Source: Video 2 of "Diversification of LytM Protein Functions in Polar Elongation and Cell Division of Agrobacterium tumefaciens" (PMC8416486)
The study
The authors examine four proteins with LytM domains (a family of cell wall peptidases and their inactive relatives) in this rod-shaped, polar-growing plant pathogen, by deleting or depleting each one and imaging the cells.

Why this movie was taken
It follows live cells as RgsM (Atu4178), a LytM protein predicted to be catalytically active, runs out. The native gene is deleted and the only copy is driven by an IPTG-inducible promoter; here IPTG is absent. Cells were pre-depleted in liquid for 6 h, then placed on a 1.25% ATGN (minimal medium) agarose pad at about 23 °C. Single-panel DIC time-lapse with no fluorescent marker; one frame every 10 min, 110 frames. The printed clock runs from 00:00:00 to 00:18:10, which fits days:hours:minutes, about 18 h. Scale bar 2 µm. The legend's heading says RgsM depletion but its text says DipM depletion; file number, frame count and main text point to RgsM. A wild-type movie, on LB agarose, is a separate file.

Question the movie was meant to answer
How do the growth, shape and division of individual cells compare with normal as RgsM is depleted, and when does any difference appear?

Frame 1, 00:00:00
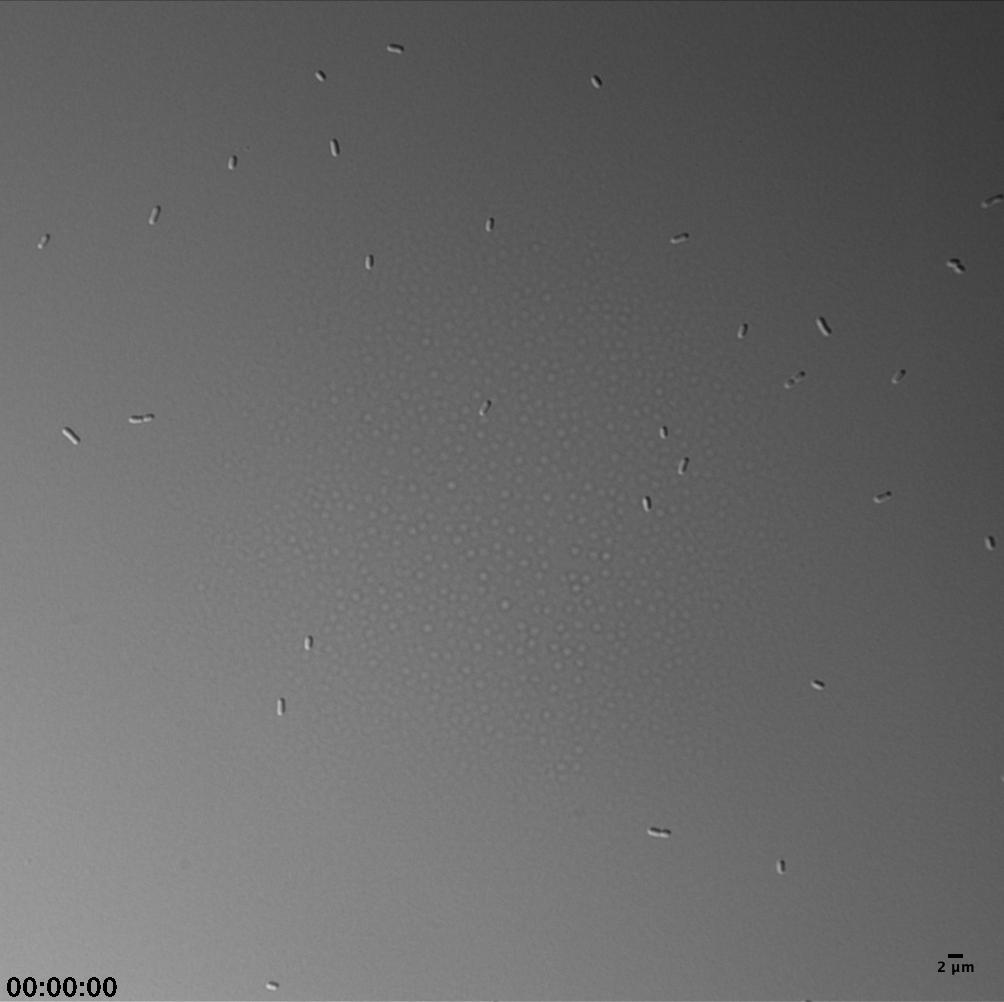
Agrobacterium tumefaciens is a Gram-negative rod whose shape is held by a thin peptidoglycan mesh in the periplasm. Known work shows that it lacks the sidewall elongation used by E. coli: each cell inserts new wall mainly at its new pole, then redirects synthesis to midcell, where the FtsZ-based division machinery constricts it and the daughters separate, creating two fresh new poles. Inserting material into a closed mesh should also require enzymes that cut existing bonds. RgsM, with a LytM domain predicted to be active, is a candidate for opening crosslinks, and its relative in Sinorhizobium is needed for polar growth. With the only copy uninduced, remaining RgsM should be diluted by growth and lost by turnover, so the movie asks which step fails first: elongation, shape or division.

After 6 h of pre-depletion, the cells still look close to normal. They lie scattered as short, fairly even rods, roughly 1.5 to 3 µm long, without obvious swelling, branching or lysis. Several longer cells are waisted near the middle, consistent with division in progress or just completed. Residual RgsM, or slack in the existing wall, probably still supports them. One still frame cannot show whether they are growing, and DIC does not report protein level.

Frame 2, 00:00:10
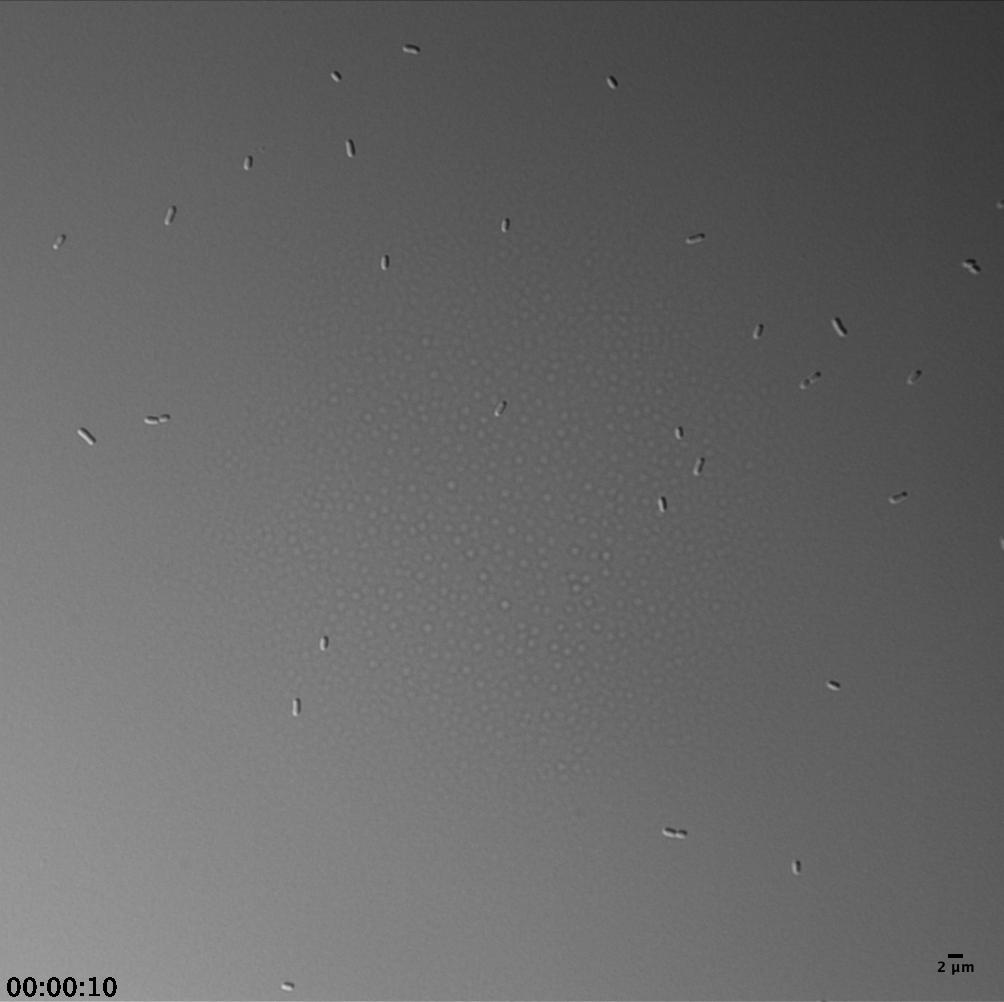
The cells hold their shape over these ten minutes, with no measurable elongation, swelling or lysis and no clear new division. That does not show that growth has stopped. A rod of about 2 µm that needs a few hours to double, a plausible pace in minimal medium at 23 °C, would add only about 0.1 µm, roughly one pixel here. The cells also all move together by the same amount, so this is drift of the field rather than swimming, and those lost at the edge were carried out of view, not lysed.

The waisted cells keep their midcell constrictions. In one or two the cleft looks slightly sharper, but the difference is too small to call progress in septation. The intact rods suggest that the existing wall still bears turgor, as expected if RgsM loss shows itself only as new wall is built. Telling slow growth from arrest will take longer intervals.

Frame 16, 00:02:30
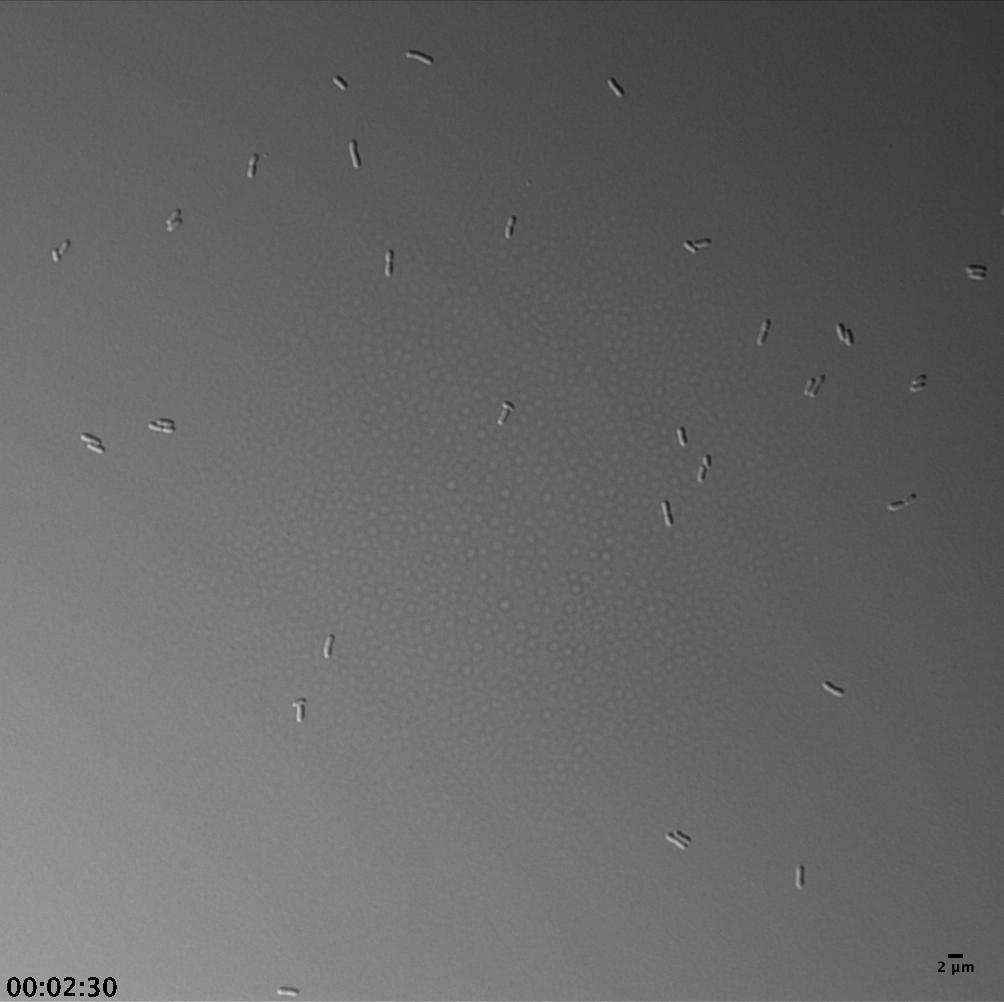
The cells are still growing and dividing, which settles the earlier doubt: they had not arrested. Over 2 h 20 min, several short rods that stay single lengthen from about 2 µm to 3.5 µm without clearly widening, implying a doubling time of roughly three hours. Some now show a midcell waist, so wall synthesis has probably moved from pole to septum. DIC cannot show where the new wall goes in.

Other cells complete division. Pairs that were already waisted at the start begin sliding past each other within the first hour, and from about 1 h to 2 h several long rods resolve into two daughters that swing out of line. Continued elongation against the agarose probably pushes the daughters past each other once their shared wall is cut. A few pairs form a V or T, more likely a short daughter pivoting at the junction than a branch, though later growth must confirm this.

Elongation, constriction and separation therefore still work without inducer, perhaps on residual RgsM; no swelling or lysis is evident.

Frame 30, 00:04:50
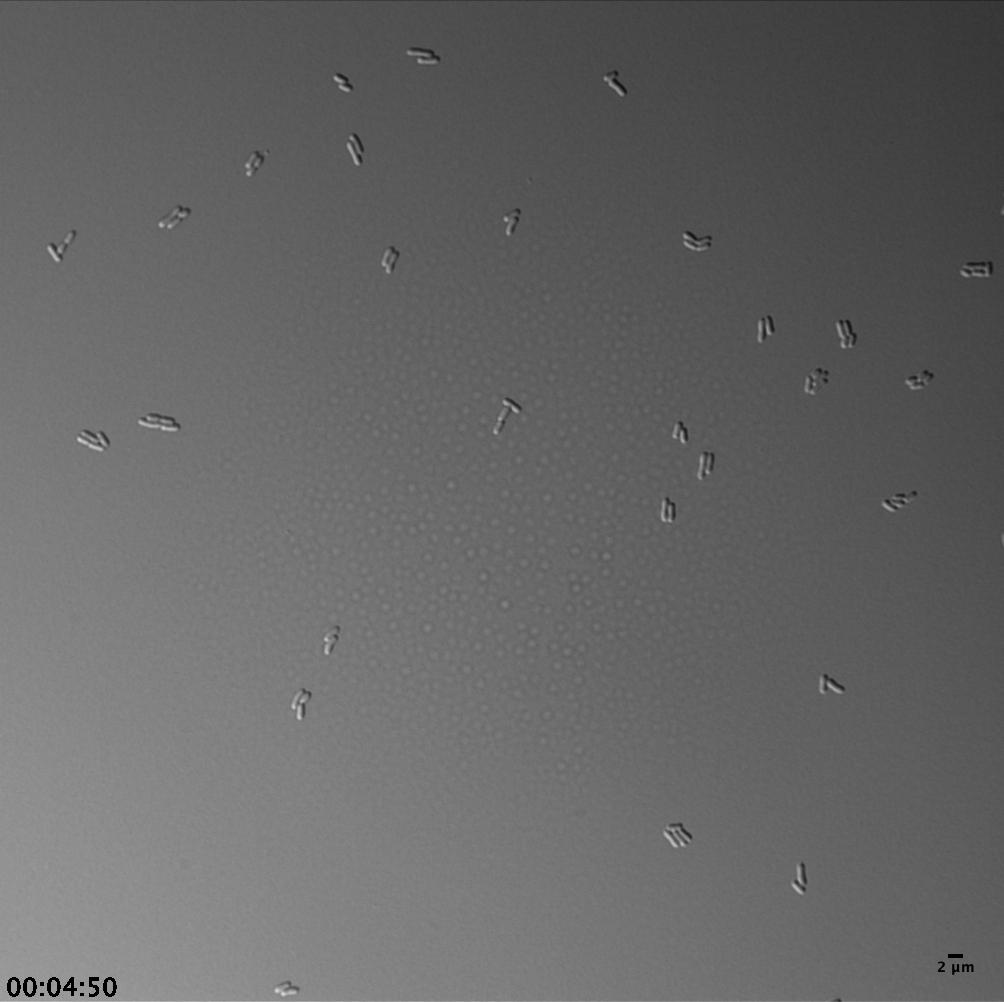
The cells have moved into another round of growth and division, so nearly 11 h after inducer withdrawal the polar growth and septation machinery still works. Nearly every rod that was single at 02:30 is now a pair, most having split between about 02:50 and 04:00. Several earlier pairs have become compact groups of three or four, roughly 2 to 3 h after their first separation, with no obvious slowing.

The T and V forms now look like pivoted daughters rather than branches. The crosspiece of the central T has lengthened into a rod of its own while its partner has elongated and become waisted, and another T has slid into a side-by-side pair.

Cell width stays fairly even, with no clear bulging or lysis. Either enough RgsM remains or other hydrolases are covering for it; DIC cannot distinguish these. Each doubling without new synthesis should halve whatever protein is left.

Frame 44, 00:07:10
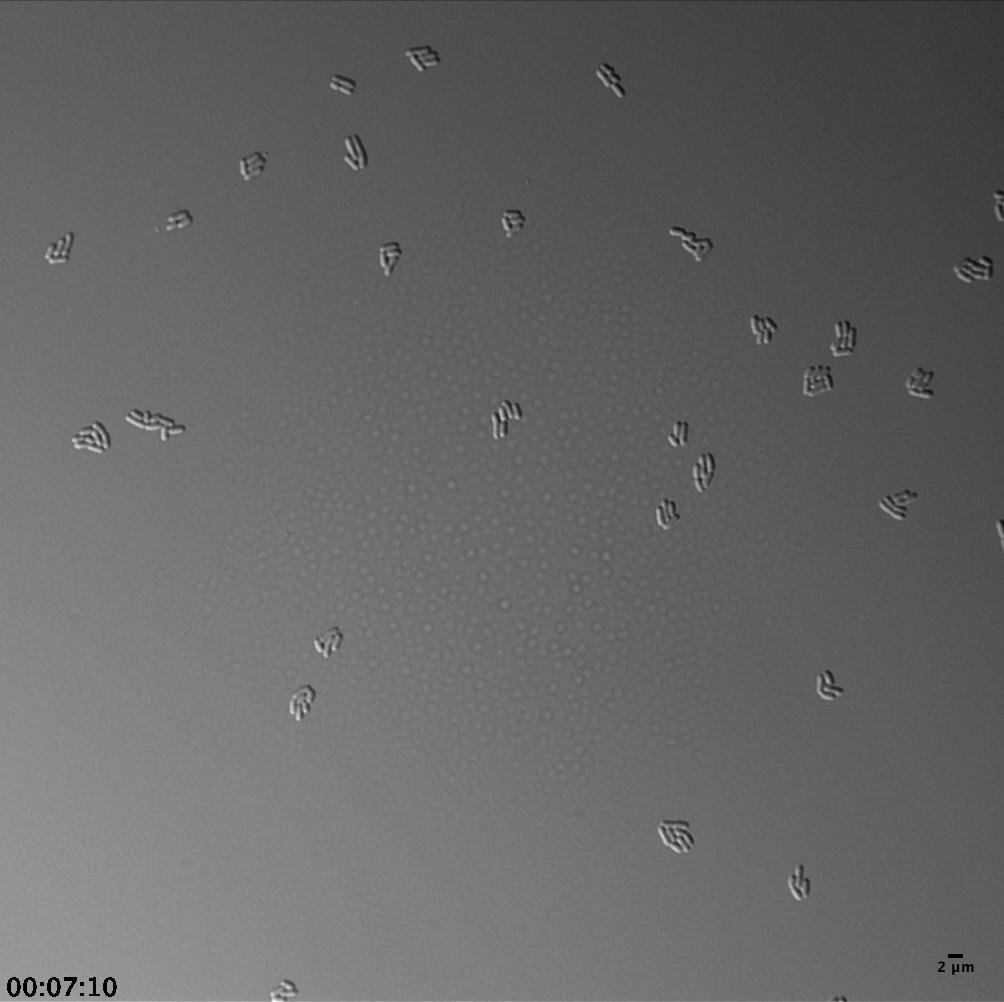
The cells carry most lineages through another round of division, about 13 h after inducer removal, so RgsM depletion has not stopped growth or septation. Many pairs become groups of three or four, with splits spread from about 05:10 to 06:50, roughly two to three hours after the previous round. Both arms of the central T have divided, giving about five rods and further supporting pivoting over branching. Daughters elsewhere slide alongside each other into compact patches or pivot into zigzags; such zigzags need no wall defect.

The lineages are not all in step. One pair near the top is still undivided or only just dividing, but both its rods have lengthened to about 3 µm and one now shows a midcell cleft, so it is late in its cycle rather than arrested.

In another group toward the left, a long rod that looked intact at 06:50 is gone by 07:00, leaving only faint fragments beside intact sisters. Loss of a whole cell within one frame is best explained by lysis, perhaps from a wall breach, but a single loss cannot be pinned on RgsM. Elsewhere the rods show no clear widening or bulging.

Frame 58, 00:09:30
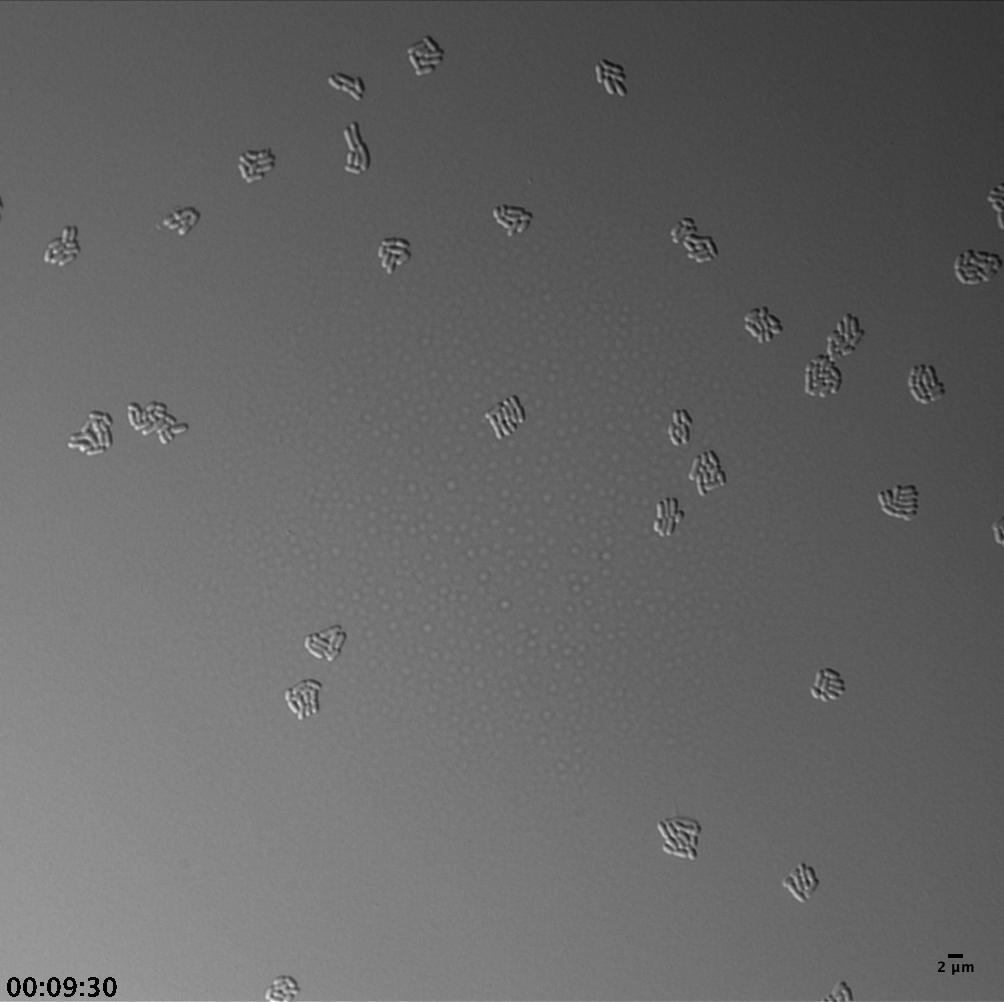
The cells keep growing and dividing about 15 h after inducer removal, so the wall still elongates and septates as RgsM presumably falls. Many groups of three or four rods become about six to eight, with splits spread across the interval. The lineages have drifted out of step but show no general slowdown: colony area doubles about every 3.5 h, close to before. In the central group, about five rods lengthen to roughly 3 to 3.5 µm and slide into a parallel stack, consistent with elongating neighbours pushing on each other under the agarose; the first of them have divided by 09:30.

The late pair near the top has divided and grown to about five rods, so it was never arrested. Beside the faint remains of the lost rod, its sisters have grown and multiplied, making that loss look like an isolated event; no other rod clearly disappears.

Roughly three doublings on the pad would dilute residual RgsM about eightfold, beyond the pre-depletion. Promoter leak, a low requirement or overlapping hydrolases could explain the still fairly even rods. Crowding now makes subtle widening hard to judge.

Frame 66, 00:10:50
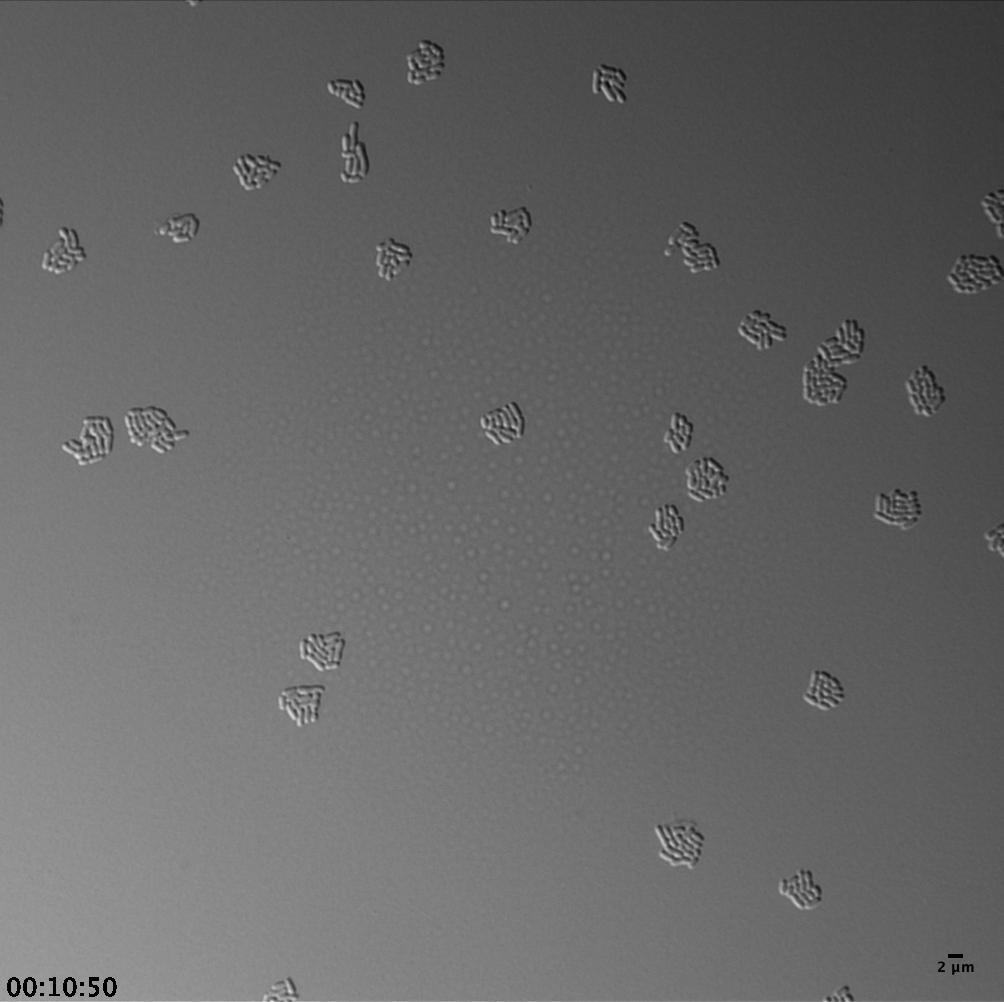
The cells keep growing and dividing almost 17 h after inducer removal, with no new loss. Colonies gain about 23 to 30% in area over these 80 minutes, a doubling time of nearly four hours, so wall synthesis is only slightly slower than at the start.

In the two-lobed group in the upper right, two rods at the outer edge of the smaller lobe pull apart from about 10:10, and one swings away so that its tip stands out as a rounded spot beside its sisters. It is probably a pivoting rod rather than a remnant: rods lying along the DIC shear direction show little but their two ends, and the colony loses no area as this happens.

Elsewhere septation continues. The remaining parallel rods of the central group divide, mostly by about 10:10, and their daughters shift into a rounder patch, again roughly three hours after the previous round. Two neighbouring colonies to its right grow further into contact. Most rods keep an even width of about 0.7 µm, so no shape defect has appeared, although the packed interiors are hard to measure.

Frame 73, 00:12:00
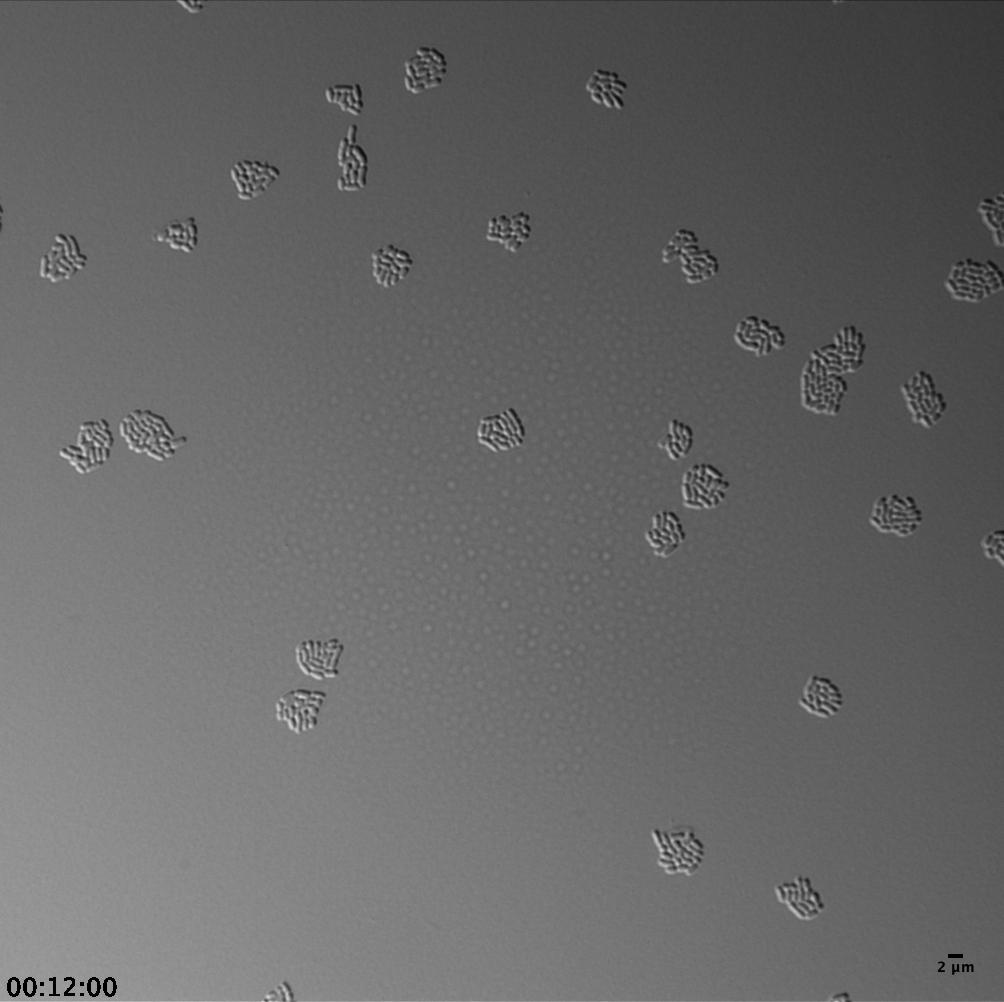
The cells stop enlarging across the whole field at about 11:30 to 11:40, some 17.5 h after inducer removal. In the half hour to 12:00 the measurable colonies gain only about 1% in area, against 8 to 9% in the half hour before, and neighbouring cells barely shift against each other. Colonies of every size stall together. RgsM should run out lineage by lineage, so a shared condition, such as a dip in temperature or oxygen, is a likelier cause, although nothing here reports it.

Before the stall, growth and septation were normal. The compact group at the top right resolves from a few long rods into more, shorter ones by 11:30, whereas the central group's daughters mainly lengthen and pack into a polygonal patch.

In the small colony just above the rounded one, an outer rod swings away from the left flank between 10:50 and 11:20 until its tip stands out. Its faint body can still be followed back to its sisters, as expected for a rod lying along the DIC shear direction, so no lysis is clear. Rods at colony margins now have a median length of about 1.5 µm, slightly shorter than before, at an unchanged width near 0.7 µm.

